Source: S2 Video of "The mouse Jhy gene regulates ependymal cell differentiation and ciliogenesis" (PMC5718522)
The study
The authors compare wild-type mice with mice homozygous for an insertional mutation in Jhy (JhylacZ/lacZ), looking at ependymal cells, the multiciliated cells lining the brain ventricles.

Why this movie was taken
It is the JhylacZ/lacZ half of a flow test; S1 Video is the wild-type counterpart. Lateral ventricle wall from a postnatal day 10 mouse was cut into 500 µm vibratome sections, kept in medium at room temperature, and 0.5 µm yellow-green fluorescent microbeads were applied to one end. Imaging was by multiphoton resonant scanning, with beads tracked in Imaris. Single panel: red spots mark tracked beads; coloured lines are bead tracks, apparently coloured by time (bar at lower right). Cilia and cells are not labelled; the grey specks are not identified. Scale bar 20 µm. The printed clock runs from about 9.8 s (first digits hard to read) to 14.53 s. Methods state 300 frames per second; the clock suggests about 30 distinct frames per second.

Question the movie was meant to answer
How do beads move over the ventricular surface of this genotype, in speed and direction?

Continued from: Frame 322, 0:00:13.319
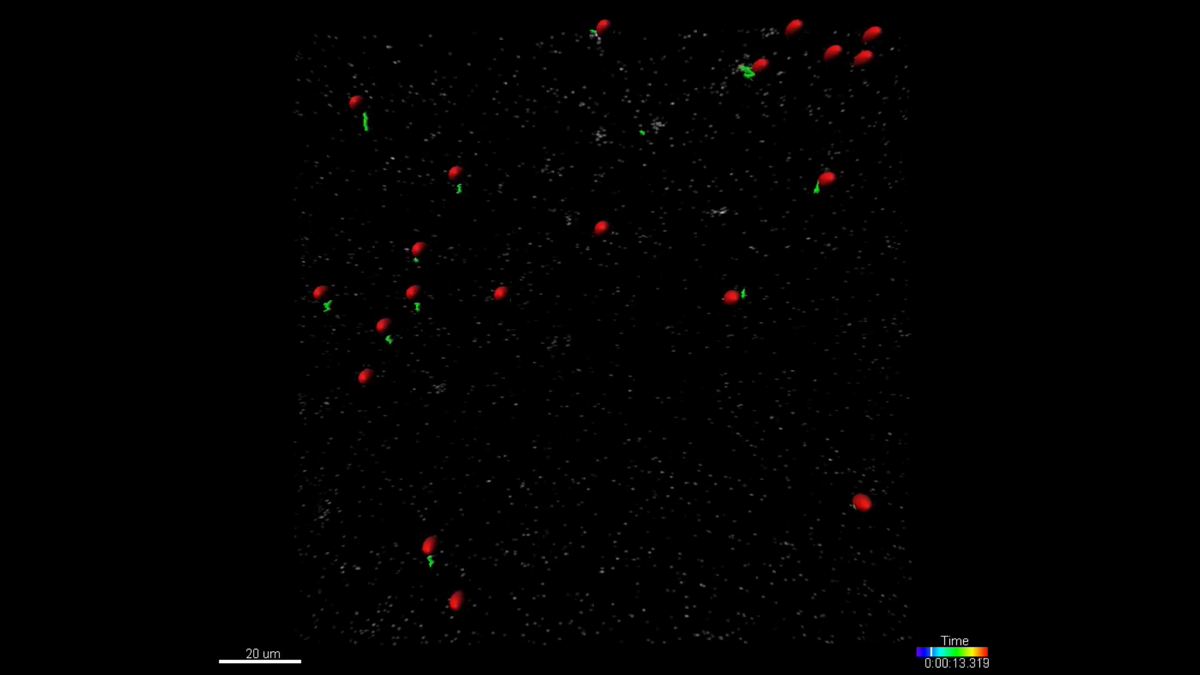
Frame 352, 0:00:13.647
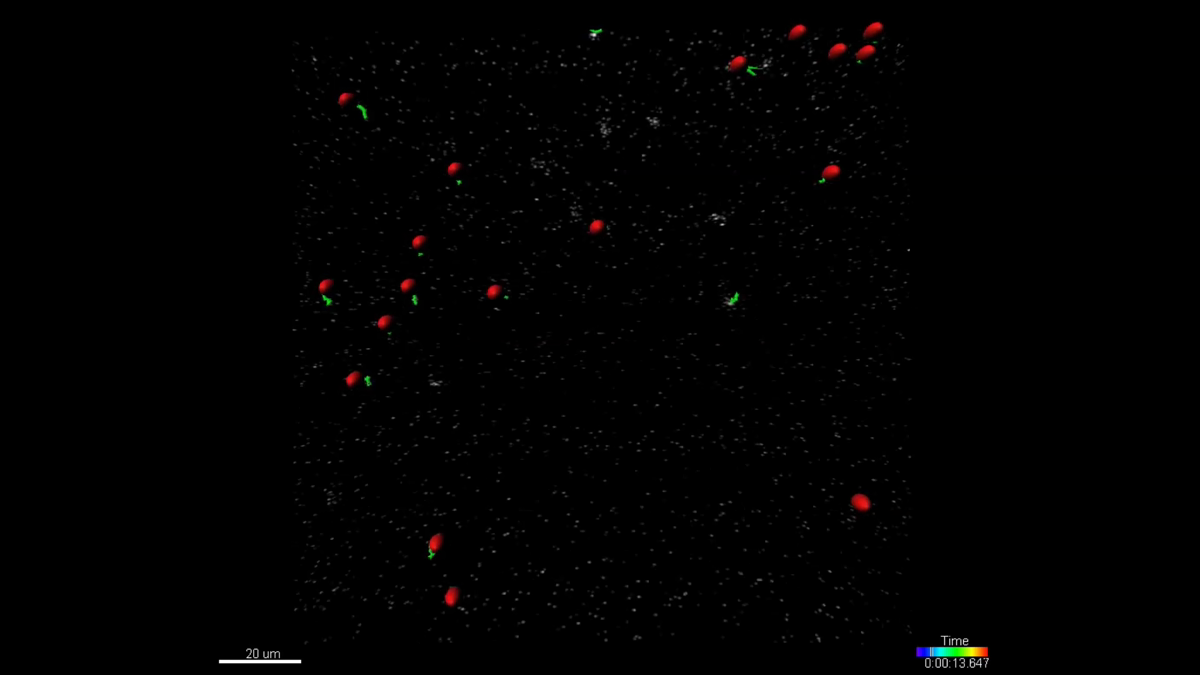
The current over the mutant wall appears to slacken, and its lopsidedness almost disappears. On the flank away from the cluster, ten beads now average only about 0.8 µm toward the usual edge in 0.33 s, or 2.5 µm/s, against roughly 6.5 µm/s before. Seven usable beads on the cluster side average near 1.5 µm/s, and the difference between sides lies within thermal scatter. The drop on the flank is only about twice what diffusion could produce in an average of ten beads. One such dip therefore neither proves that the current has weakened nor rules out lasting strong and weak patches of cilia.

Sideways motion is clearer: two flank beads slide outward by about 2.5 and 3 µm, more than diffusion readily explains, while one nearby moves inward. Poorly aligned ciliary drive could deflect them, but so could shifting passive flow or movement through depth.

The inner-cluster marker returns about 4 µm almost instantly, supporting localisation error or a brief swap. Two other markers vanish with grey signal remaining, so both beads probably went undetected.

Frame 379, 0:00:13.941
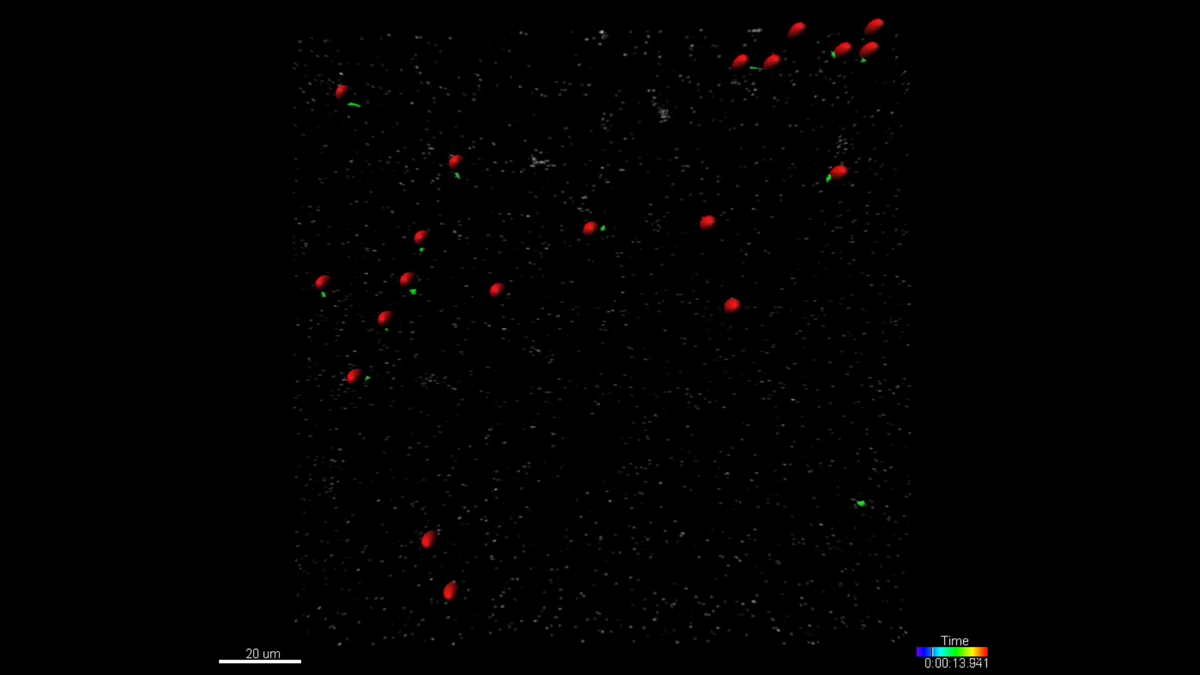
The current over the mutant wall keeps its usual direction and again runs faster on one side. On the flank away from the cluster, all ten beads gain ground toward the usual edge, averaging about 1.2 µm in 0.29 s, or 4 µm/s. That is slightly above the last interval, but the rise lies within thermal scatter and is no proof of recovery. Six beads on the cluster side average near 0.5 µm, or 2 µm/s, and several slide outward; one just below them drifts outward gradually by about 2 µm.

Between the flanks, one newly marked bead and one that regains its marker slip back about 1 µm over the last 0.2 s, and a third creeps sideways. Each step is within thermal range, but the bead that regains its marker has been losing ground for over a second. This hints at slack or recirculating fluid. Groups of cilia pumping unevenly would fit, as would passive shear or differences in bead height.

The isolated bead far below the cluster makes almost no net progress before losing its marker, yet it goes on jittering from frame to frame like a free bead, so it is probably suspended in slow fluid rather than attached to tissue.

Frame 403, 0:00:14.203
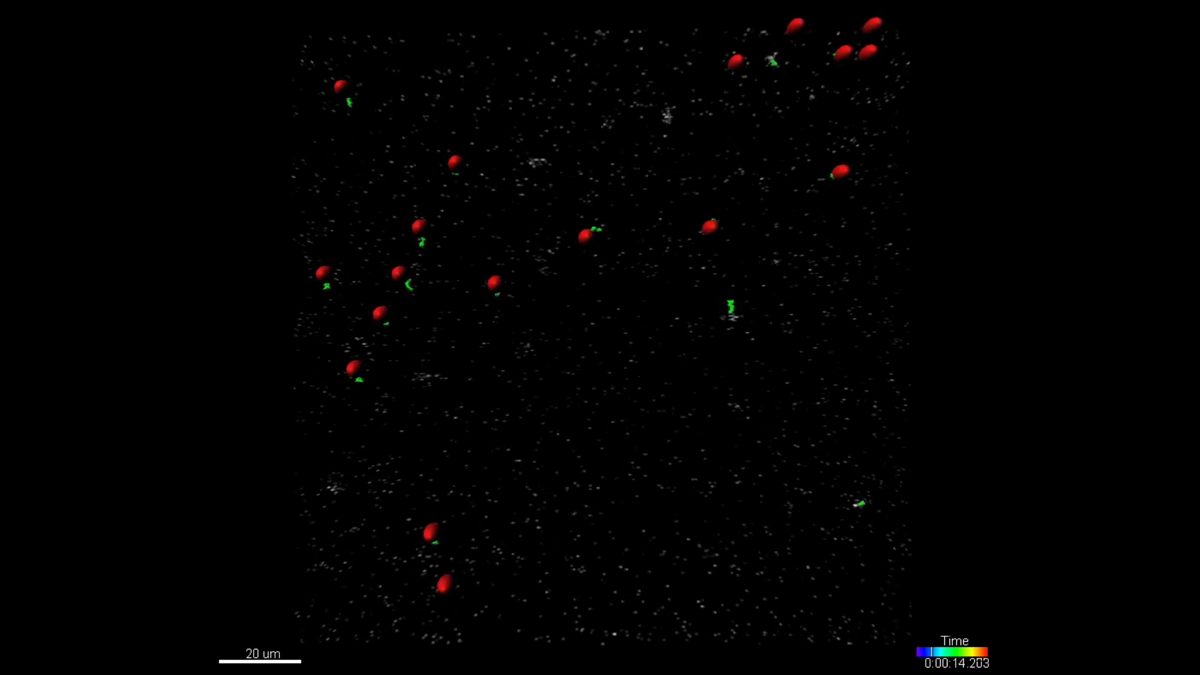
The current over the mutant wall is clearly lopsided, with reverse motion between the two flanks. On the flank away from the cluster, nine of ten beads gain ground toward the usual edge, averaging about 1.7 µm in 0.26 s, or 6 µm/s. The six usable beads on the cluster side average almost zero, with two neighbours slipping back nearly 1 µm.

In mid-field, two beads end about 1 and 2 µm back. A third slips back over 1 µm before losing its marker, with grey signal farther along the same path. Their agreement exceeds what diffusion readily gives. The third bead is the stronger evidence: it has now retreated about 8 to 9 µm since it was first marked at about 11.9 s, several times what diffusion should give it. Fluid there is therefore probably moving against the main drift. Poorly coordinated groups of ependymal cilia could create such a shear or eddy, but passive return flow around the slice could too.

Grey signal remains beside the isolated bead's last track, so that bead is still present but undetected; this does not show that it is attached.

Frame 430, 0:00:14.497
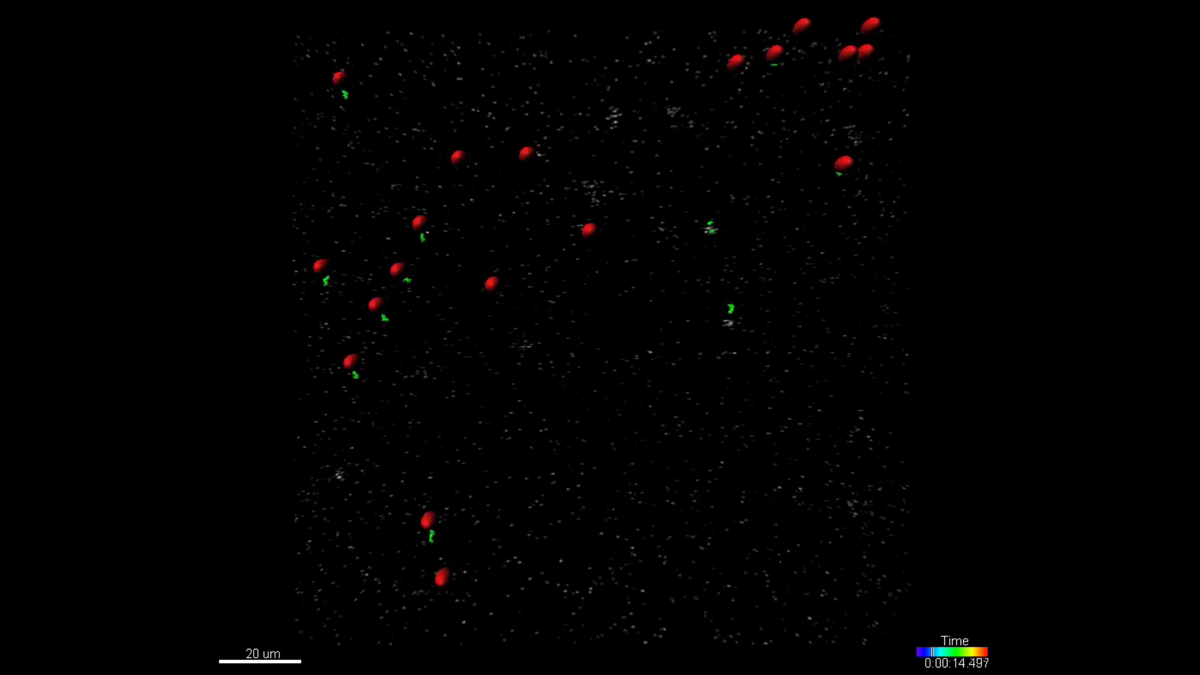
The current over the mutant wall stays uneven. On the flank away from the cluster, nine of ten beads gain ground, averaging about 1.5 µm in 0.29 s, or 5 µm/s. In mid-field the beads part company: one that had slipped back recovers about 1.5 µm, while another loses its marker with grey signal nearby. The bead that had been retreating is still unmarked, but its grey patch lies about 1 µm farther back. With that added, it has lost about 10 µm since 11.9 s. Reverse flow is therefore well supported at that one place, though not across the whole mid-field.

Four cluster beads show almost no net advance, one of which slides outward by about 1.5 µm. The bead below them, however, gains about 2 µm. Some cluster beads lie at the imaged field's edge, where clipping could hide advance, so earlier notes may have overstated the lopsidedness.

The isolated bead's grey patch shifts about 1.5 to 2 µm sideways, which shows that it is not fixed to tissue.

Overall, the mutant surface sits under slow, uneven transport. Poorly coordinated cilia would fit, but passive drift remains possible.

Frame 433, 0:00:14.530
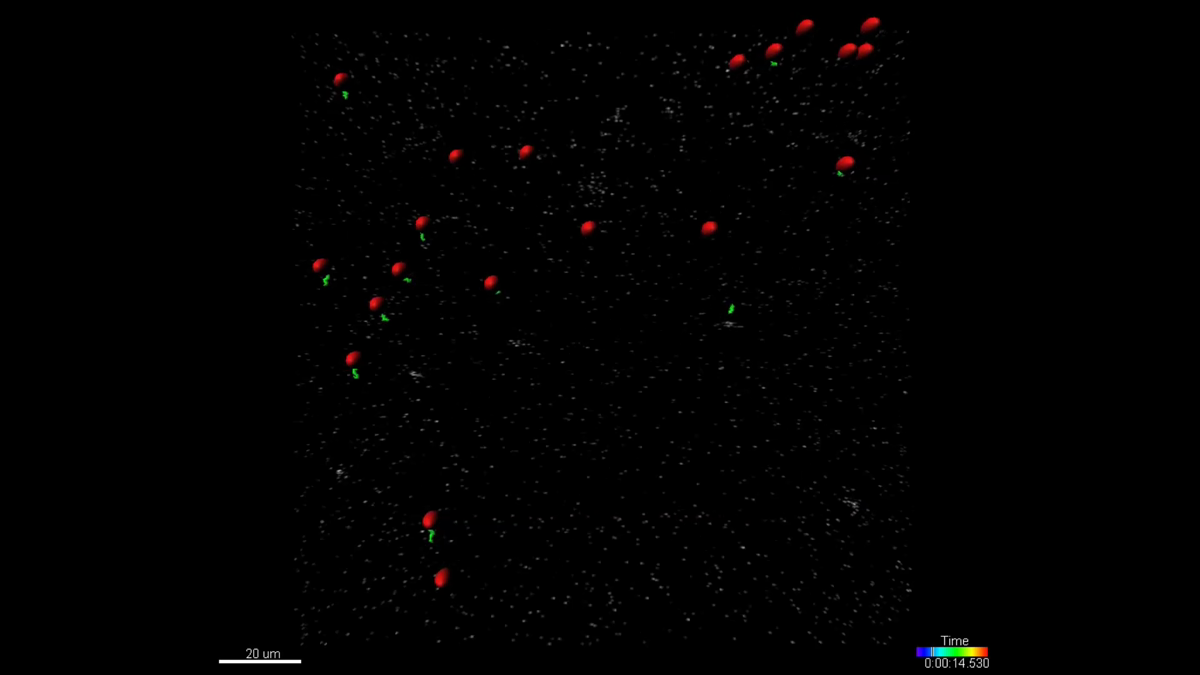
The current over the mutant wall cannot have changed measurably here, because only 0.033 s passes. At about 5 µm/s the drift would carry a bead less than 0.2 µm, while diffusion alone gives about 0.25 µm along each axis. Most beads shift 0 to 0.5 µm in mixed directions, and the largest step, on the flank away from the cluster, is about 1 µm. These are jitter and localisation scatter, so a single frame says nothing about ciliary pumping.

One mid-field bead regains its marker where grey signal had remained, confirming that it went undetected rather than being swept off. The grey patch behind its neighbour's track persists; one frame is too short to show whether that bead's long retreat goes on.

The beads therefore remain in a slow, uneven drift of a few micrometres per second. In the wild-type counterpart, beads run along nearly straight, parallel paths and cover about 3 µm in each recorded frame, some twenty times more than here. That makes weak or uncoordinated ciliary pumping the likely reading, although the residual drift itself may be passive.

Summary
Ependymal cells line the brain ventricles, and their motile cilia normally beat in coordinated directions to push cerebrospinal fluid along the wall. Here the cilia are invisible, so the beads report only fluid motion beside the JhylacZ/lacZ wall.

From 9.8 to 11.3 s the beads crept at a few micrometres per second with strong thermal jitter. From 11.8 to 14.5 s the small steps added up. Most beads on the flank away from the cluster travelled about 12–20 µm, roughly 4.5–7 µm/s. Diffusion should give only about 2 µm per axis, so a slow directed current is clear.

Cluster beads covered about 4–8 µm, largely outward, and the bead just below them nearly 13 µm. The fan therefore survives over the longer span. The difference between flanks was already present by about 12.2 s. Its near loss at 13.6 s is only marginally beyond thermal scatter. Mid-field beads disagreed: one advanced about 11 µm before 12.8 s, others crept sideways, and one moved backward.

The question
The movie answers this for the mutant. Over this surface the beads move slowly, mostly about 1.5–7 µm/s, toward one shared edge, with headings fanning outward and large local differences. Comparing 11.781 with 14.530 s shows it best; 11.9 to 14.5 s shows the bead that moves backward.

In the wild-type counterpart (S1 Video) beads run in nearly straight, parallel lines, about 3 µm per recorded frame. If its frames are spaced as here, that is about 95 µm/s, and still roughly 60 µm/s if judged from the beads' sideways jitter, since its clock is unreadable. The mutant current is thus more than tenfold weaker and far less aligned. Earlier work found sparse, short, disoriented cilia with 9+0 or 8+2 axonemes in this mutant, judged nearly immotile [PMC9315228], which fits. One slice each cannot show whether the residual drift is ciliary or passive. Bead height is unknown and clipping at the field's edge may hide some cluster motion. The printed mutant clock is supported by the beads' own jitter, about 0.8 µm²/s, as expected for 0.5 µm beads in water.

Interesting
1. The flow diverges and differs in speed across roughly 100 µm. Neighbouring groups of ependymal cells might pump in different directions. I am fairly sure of the divergence, unsure of the cause. Imaging flow and basal-body orientation in the same slice, then repeating after stopping the cilia, would test it.

2. One mid-field bead moves about 10 µm against the main drift from 11.9 to 14.5 s, several times what diffusion should give. A second slips back about 3–4 µm from 13.7 to 14.7 s, while a third mostly creeps sideways. This could be a shear zone or return flow. I am fairly confident that the first bead's retreat is real, less so of a wider eddy, as few beads are tracked. Longer, depth-resolved tracking would show whether it persists over particular cells.

3. The isolated bead slows from about 3 µm/s before 11.8 s to about 1.5 µm/s by 13.9 s, then its dim image shifts back about 2 µm by the end. It keeps jittering like a free bead throughout, so it was probably not resting on tissue. It may have entered slower fluid or neared the wall; confidence is low. Labelling the cilia and measuring bead height would distinguish these.

